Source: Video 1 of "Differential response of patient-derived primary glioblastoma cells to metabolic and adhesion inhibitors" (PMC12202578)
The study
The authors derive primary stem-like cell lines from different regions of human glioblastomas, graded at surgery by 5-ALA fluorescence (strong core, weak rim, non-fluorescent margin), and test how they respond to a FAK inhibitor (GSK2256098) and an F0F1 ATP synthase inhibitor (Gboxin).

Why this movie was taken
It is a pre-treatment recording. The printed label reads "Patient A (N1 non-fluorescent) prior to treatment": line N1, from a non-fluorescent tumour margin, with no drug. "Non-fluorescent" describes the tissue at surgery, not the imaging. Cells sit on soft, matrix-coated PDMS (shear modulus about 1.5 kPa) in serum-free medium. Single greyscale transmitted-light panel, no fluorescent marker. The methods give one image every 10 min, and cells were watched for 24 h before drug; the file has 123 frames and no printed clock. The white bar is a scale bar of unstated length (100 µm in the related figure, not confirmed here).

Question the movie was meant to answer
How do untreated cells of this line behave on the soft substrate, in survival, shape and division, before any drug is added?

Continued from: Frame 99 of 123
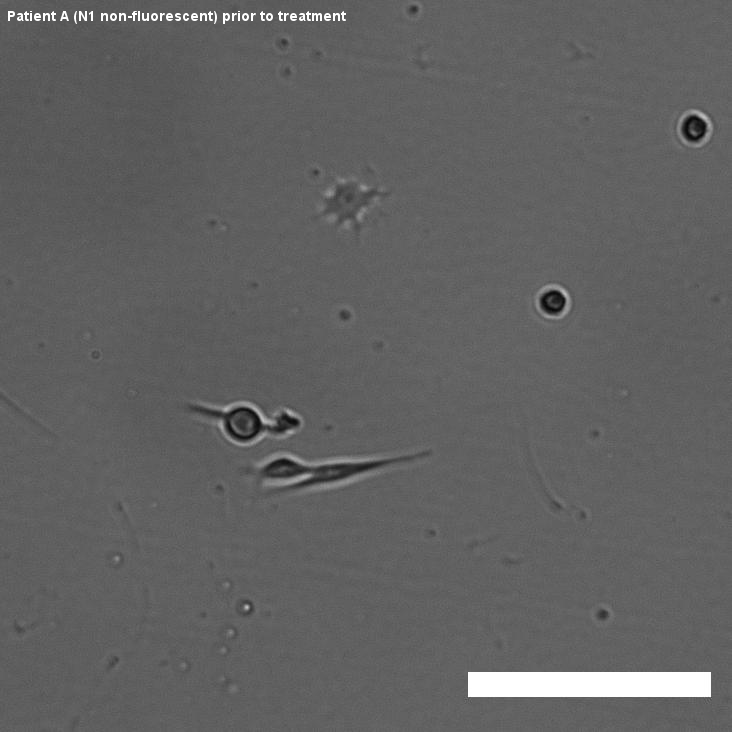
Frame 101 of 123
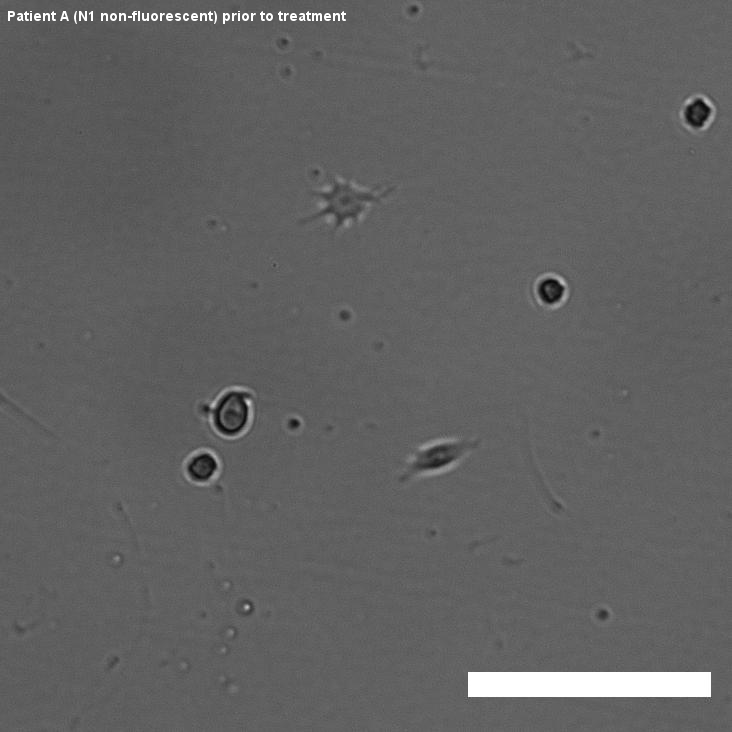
The younger daughters have broken apart, and each is pulled toward its own outer grip, as the first pair was. Within 10 min a wide gap opened between them. One kept its long outer tip in place while its body shortened toward it, then flattened into a short spindle there. The other drew up to the end of its new process and rounded. Probably the outer adhesions held while contractility hauled in the freed bodies, so their contact was lasting but breakable.

The neighbouring cell has withdrawn its front completely: the crumpled stub shrank to a bud within 10 min and was then gone. Its sphere is at least as wide as those that divided before, which keeps mitotic rounding likely. The large, smooth body then became oval, with a small knob left from its trailing process and a thin crescent beginning at one end, but no metaphase plate or furrow is clear.

The original upper cell remains a star, with two opposed arms lengthening, perhaps an early axis. The older daughters remain rounded, slightly more angular, and still drift, so their grip is probably weak.

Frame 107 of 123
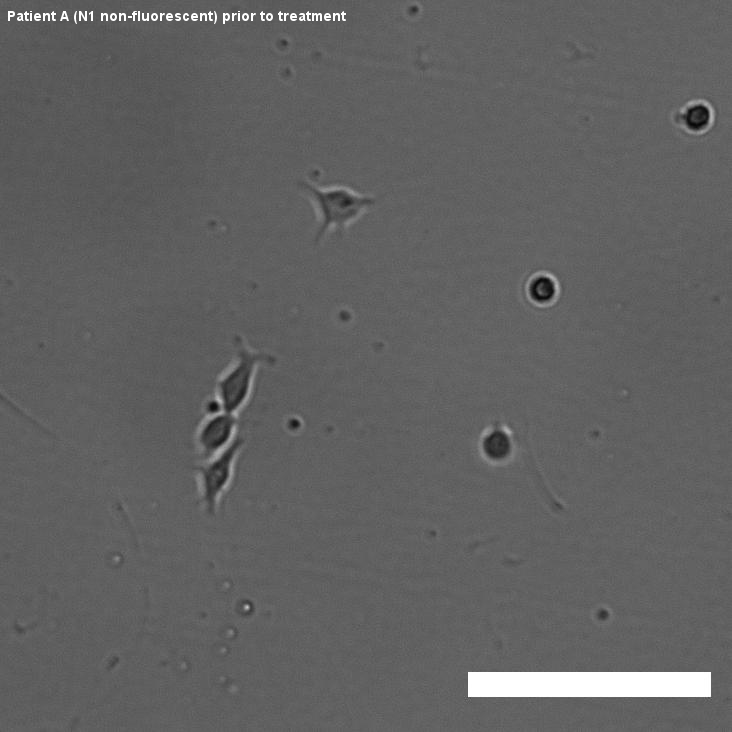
The neighbouring cell has probably completed the third division in this movie, making mitosis the best explanation for its rounding. Its route was irregular: over about 30 min it pushed out a curved arm from one end, then became several lobes, and 10 min later was two similar-sized bodies. High cortical tension may have driven cytoplasm into a polar bleb, with the small middle lobe reabsorbed later. No chromosomes are visible, but both bodies spread within the next 10 min, arguing against fragmentation. The younger daughter beside them flattened and elongated too, so three cells now lie in a chain, perhaps adherent.

Her sister lengthened into a spindle, then rounded within 10 min toward its farther end, probably after its other grip failed; it is now paler and may be starting to respread. The original upper cell exchanged many points for fewer, changing arms, so its possible axis did not win. The older daughters remain round and undivided, the upper with a new small knob.

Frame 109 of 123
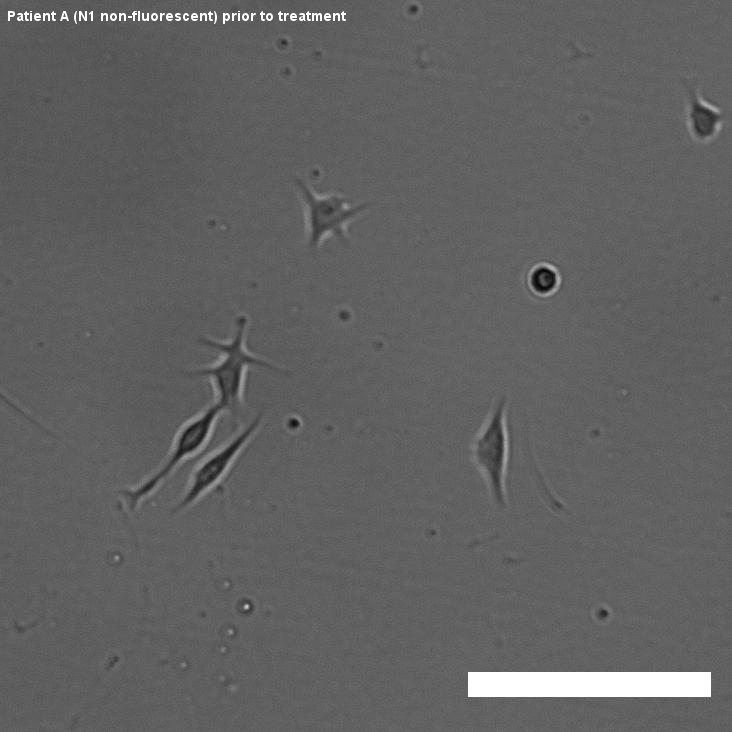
The third division has yielded two live, spreading daughters: all three cells in the former chain now hold processes, which makes fragmentation very unlikely. Three mother cells have become six daughters and the original upper cell stays single, so seven cells are in view and none has visibly died. The middle and lower cells became spindles within 10 min. The middle one then extended a long outer process with a splayed tip, while its other end still meets the upper cell. The lower cell slipped out of line and now lies alongside, so the three-cell chain was a brief arrangement. The upper cell sent out several thin arms at its free end, probably probing for grip before choosing a front.

The separated younger daughter flattened into a diamond within 10 min, then a spindle, so her rounding was reversible. The upper older daughter also flattened and grew one process. A small knob preceded its spreading again, perhaps an early contact-seeking protrusion. Its sister remains round with slight drift, and the original upper cell keeps remodelling its arms without an axis.

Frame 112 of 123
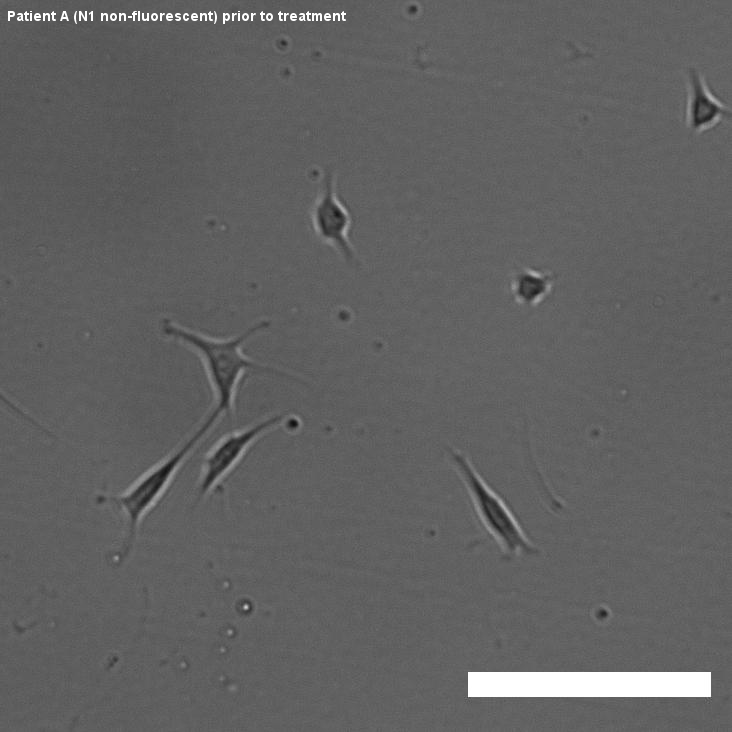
All seven cells now have some protrusion or angular outline, as the last round cell, the lower older daughter, flattened into a small spiky body within 10 min. Her more than 3 h of rounding was therefore reversible, which argues against death. Her sister broadened into a triangle with a second process.

In the former chain, the middle and upper cells are stretching apart. The middle cell's body slid toward its outer end, where the tip forked, drawing its inner end into a long thin process that still meets the upper cell. The upper cell lost several arms, keeping three, as its body moved up among them. This resembles the earlier daughter pairs before they parted, so tension is probably building. The lower cell shortened, then turned and extended to a nearby bead.

The separated younger daughter made a clear migration step: she lengthened, drew her body toward the leading end within 10 min, then re-extended along a tilted axis. The original upper cell resolved to two opposed arms, but its body is already compacting, so that axis may not last.

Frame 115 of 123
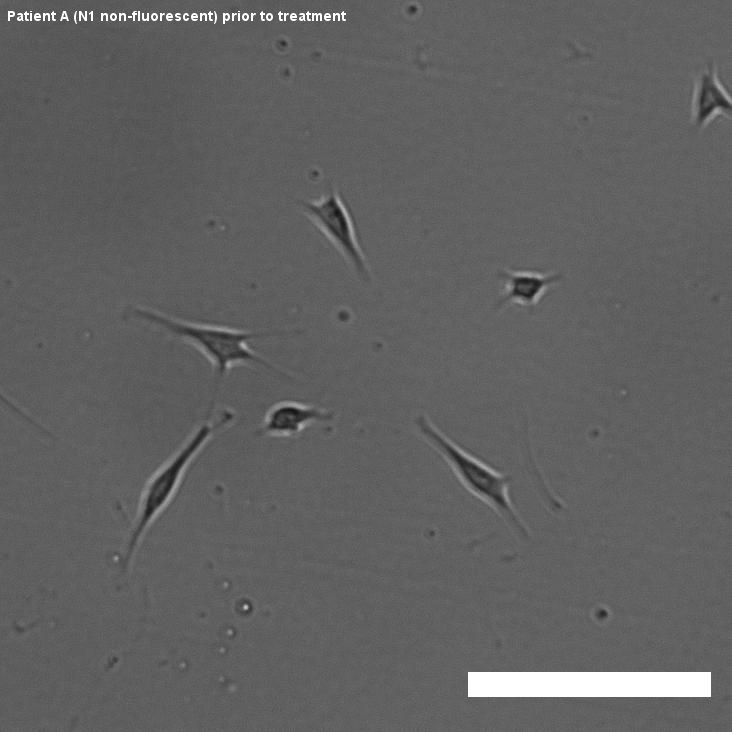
The stretched pair in the former chain is letting go, but not by the abrupt recoil that ended earlier partnerships. As the upper cell drove a long front outward, its arm toward the middle cell thinned over 20 min, and in the last 10 min became a faint thread that may still touch. The middle cell kept its inner tip almost in place, now bent and splayed, while its outer fork narrowed and its body crept inward. Probably that tip had its own grip on the gel, so losing the link released little tension.

The lower cell turned, briefly met this junction, then drew in its rear within 10 min and moved onto the bead, which is now hidden; whether it is covered or engulfed is unclear.

The separated younger daughter lengthened at both ends, then reversed: the end that had trailed in her last step now leads, and her body follows it back. I doubted the original upper cell's axis, but it held and lengthened into a wedge with a two-pointed end. The lower older daughter sprouted more thin points, so her spreading continues. All seven cells remain.

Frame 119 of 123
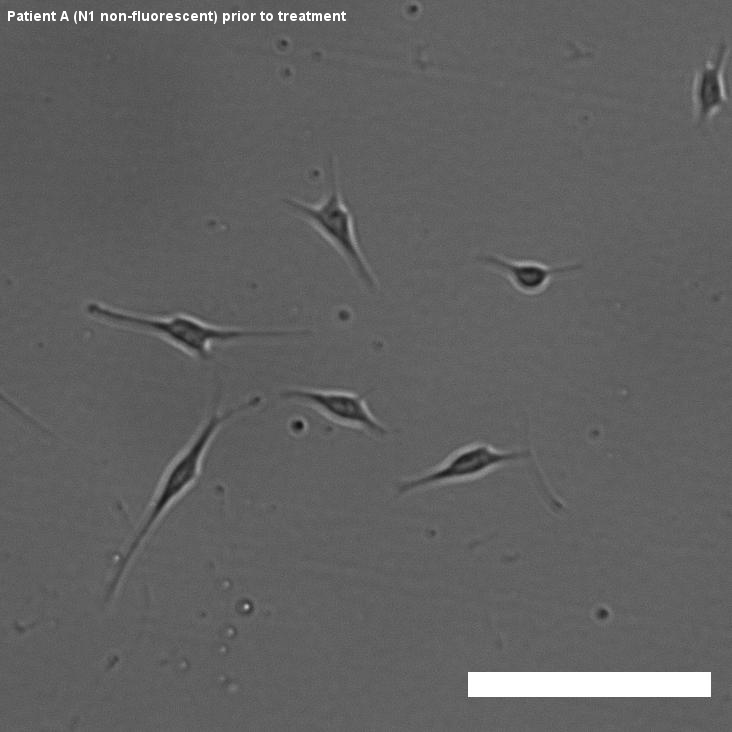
The former chain's last visible link has gone with little recoil. The thread vanished within 10 min, but the middle cell's inner tip kept its place and then crept outward, while its other end lengthened too. This supports the idea that the tip had its own grip on the gel. The upper cell shed its side arms, then advanced its knobbed front with its body following, leaving one long trailing process.

The lower cell left its bead behind within about 30 min, so it had covered the bead rather than kept it engulfed, and is now a spindle. The separated younger daughter first lengthened, her rear meeting the thin strand on the gel. Within 10 min she lost her old front and compacted while that contact held, then began a front on a new axis.

The lower older daughter now has two opposed arms, but her body has rounded between them, so choosing an axis again came without full spreading. The original upper cell extends both points of its fork, probably as competing fronts, and has barely moved. All seven cells remain, with no new division.

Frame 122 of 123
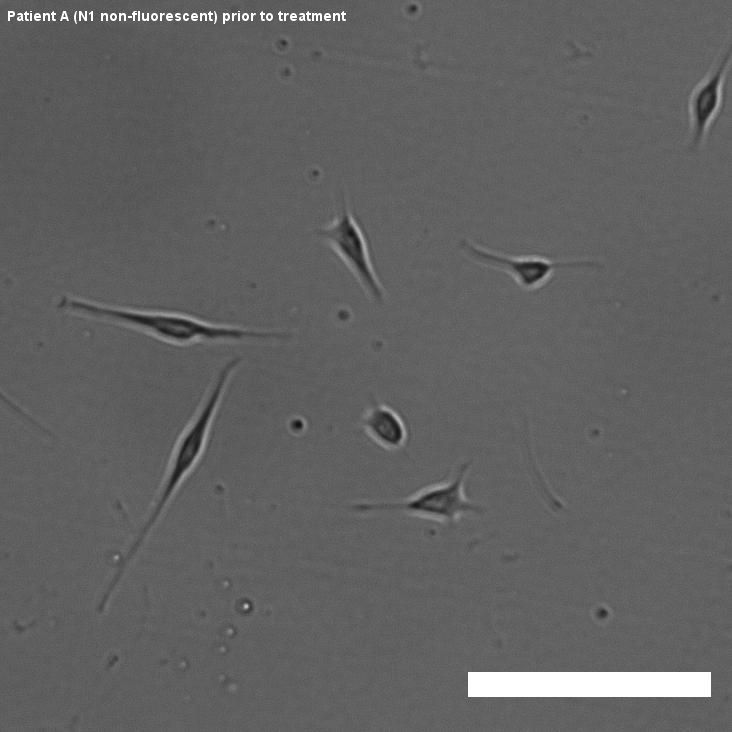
These untreated cells keep trading one grip for another. The separated younger daughter lost her contact with the strand within 10 min and drew up into a teardrop while her new front held. She lengthened that front and moved toward it, but in the last 10 min her body slid back and new arms sprouted on the opposite side, so this front is already losing its lead. The contact was therefore temporary, and her rear probably released under contractility. The lower cell rounded within 10 min, respread on a turned axis, then compacted again, its fastest cycle so far and too brief to suggest mitosis.

The middle cell replaced its gripping inner tip: a side branch grew as the knobbed one withdrew, and the body followed the winner. The original upper cell's fork shortened while its body and opposite tip advanced, so calling the points competing fronts now looks wrong; they behave as a rear. The upper chain cell pushes its front outward faster than its body follows, and both older daughters are lengthening into two-ended forms.

Over about 20 h without drug, three mother cells have given six daughters and the upper cell has stayed single, with no visible death; the one cell lost from view migrated out.

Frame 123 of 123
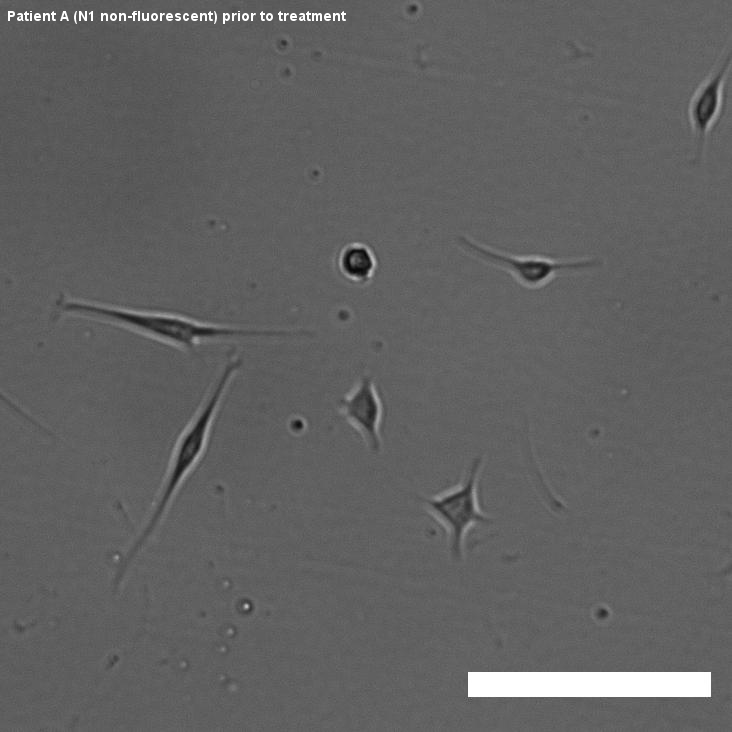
The original upper cell has lost its polarity at the end of the recording, rounding into a refractile sphere within 10 min. Its fork and opposite tip both withdrew, so contractility probably won as adhesions at both ends failed. Its earlier roundings reversed without division, and this sphere is about as wide as those and narrower than any of the three that divided, which favours another adhesion cycle. Mitotic entry cannot be excluded because the movie stops here.

The lower cell went the other way, flattening from compact oval to angular diamond in the same interval, so opposite changes beside each other point to each cell's own state rather than a shared disturbance. The separated younger daughter lost her long front and became a four-armed star as her body slid back a little further. The older daughters kept their two-ended forms, while the upper chain cell lengthened its trailing process with little advance.

This untreated field therefore shows survival, three divisions and migration interrupted by frequent, reversible loss of grip, a baseline in which rounding alone would not signal drug damage.

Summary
These margin-derived glioblastoma cells grip a soft matrix, probably through integrins and FAK, and actomyosin pulls against that grip. When adhesion holds at one end and releases at the other, a cell moves in steps. When it fails all round, the cell rounds, then usually flattens into a star or spindle and tries again. Both molecular steps are inferred, as nothing is labelled.

Taking 10 min per frame, the cells in view went 12 h without dividing. Two of them, the upper and lower cells, cycled between spreading and rounding; the spindle cell and the neighbouring cell stayed spread, and the neighbour migrated persistently behind a long process. Divisions were then seen at about 12 h (spindle cell), 14 h 10 min (lower cell) and probably 17 h 30 min (neighbouring cell). The second followed a dark bar resembling a metaphase plate. All six daughters spread, most within tens of minutes; four later rounded again, one of them for more than 3 h before respreading. Seven cells remained at 20 h 20 min, mostly spread, with the original upper cell rounded again.

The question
The movie answers it partly. Survival is clear for this field: no cell visibly died, and round cells respread (frames 33–49, 93–112). Death would probably have been visible, since in another recording from this paper (line N2 after Gboxin) cells broke into clusters of fragments that never respread. Shape is also clear: many cells alternate between spindle, star and sphere, often changing within 10 min, although two of the mother cells rounded only to divide. Division is shown at frames 69–75 and 81–91, and is probable at frames 99–109. Four cells were in view at the start and seven at the end, but one starting cell migrated out and the neighbouring cell came in, so the firm result is three mother cells giving six daughters, with one cell staying single. So few cells over about 20 h cannot give a rate for the line, and without a stiff-substrate comparison, the softness cannot be credited as the cause. Most identities can be followed image by image; which sister is which is uncertain only where the younger daughters overlap.

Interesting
1. Rounding was frequent, reversible and different between neighbours. It could reflect unstable adhesions overcome by contractility; in HeLa cells, partial loss of adhesion itself triggers actomyosin contraction that completes rounding (PMC10165398). Spheres that divided were wider than the upper cell's spheres, which did not. I am confident of the behaviour, not the cause. Imaging paxillin and actin with traction-force measurement, on gels of several stiffnesses and with graded FAK or myosin inhibition, would test this.

2. Two sister pairs stayed linked, stretched and recoiled when they parted (frames 79–91, 97–101); a third parted with little recoil (frames 112–116). Pulling by the daughters could help complete separation, as migration traction can break the bridge in re-adhering fibroblasts (PMC5823655), or the link could be ordinary cell-cell adhesion. Tension is likely in the first two; the link's nature is unknown. Midbody and cadherin markers, with laser cutting of the link, would separate these.

3. The upper cell lost grip repeatedly and never divided, while the three mother cells divided within about 5.5 h of each other, only one of them having rounded without dividing beforehand. Poor adhesion might delay its cell cycle, or it may simply have been at another stage. This is a weak lead from one cell. FUCCI reporters with adhesion tracking across many cells would test it.

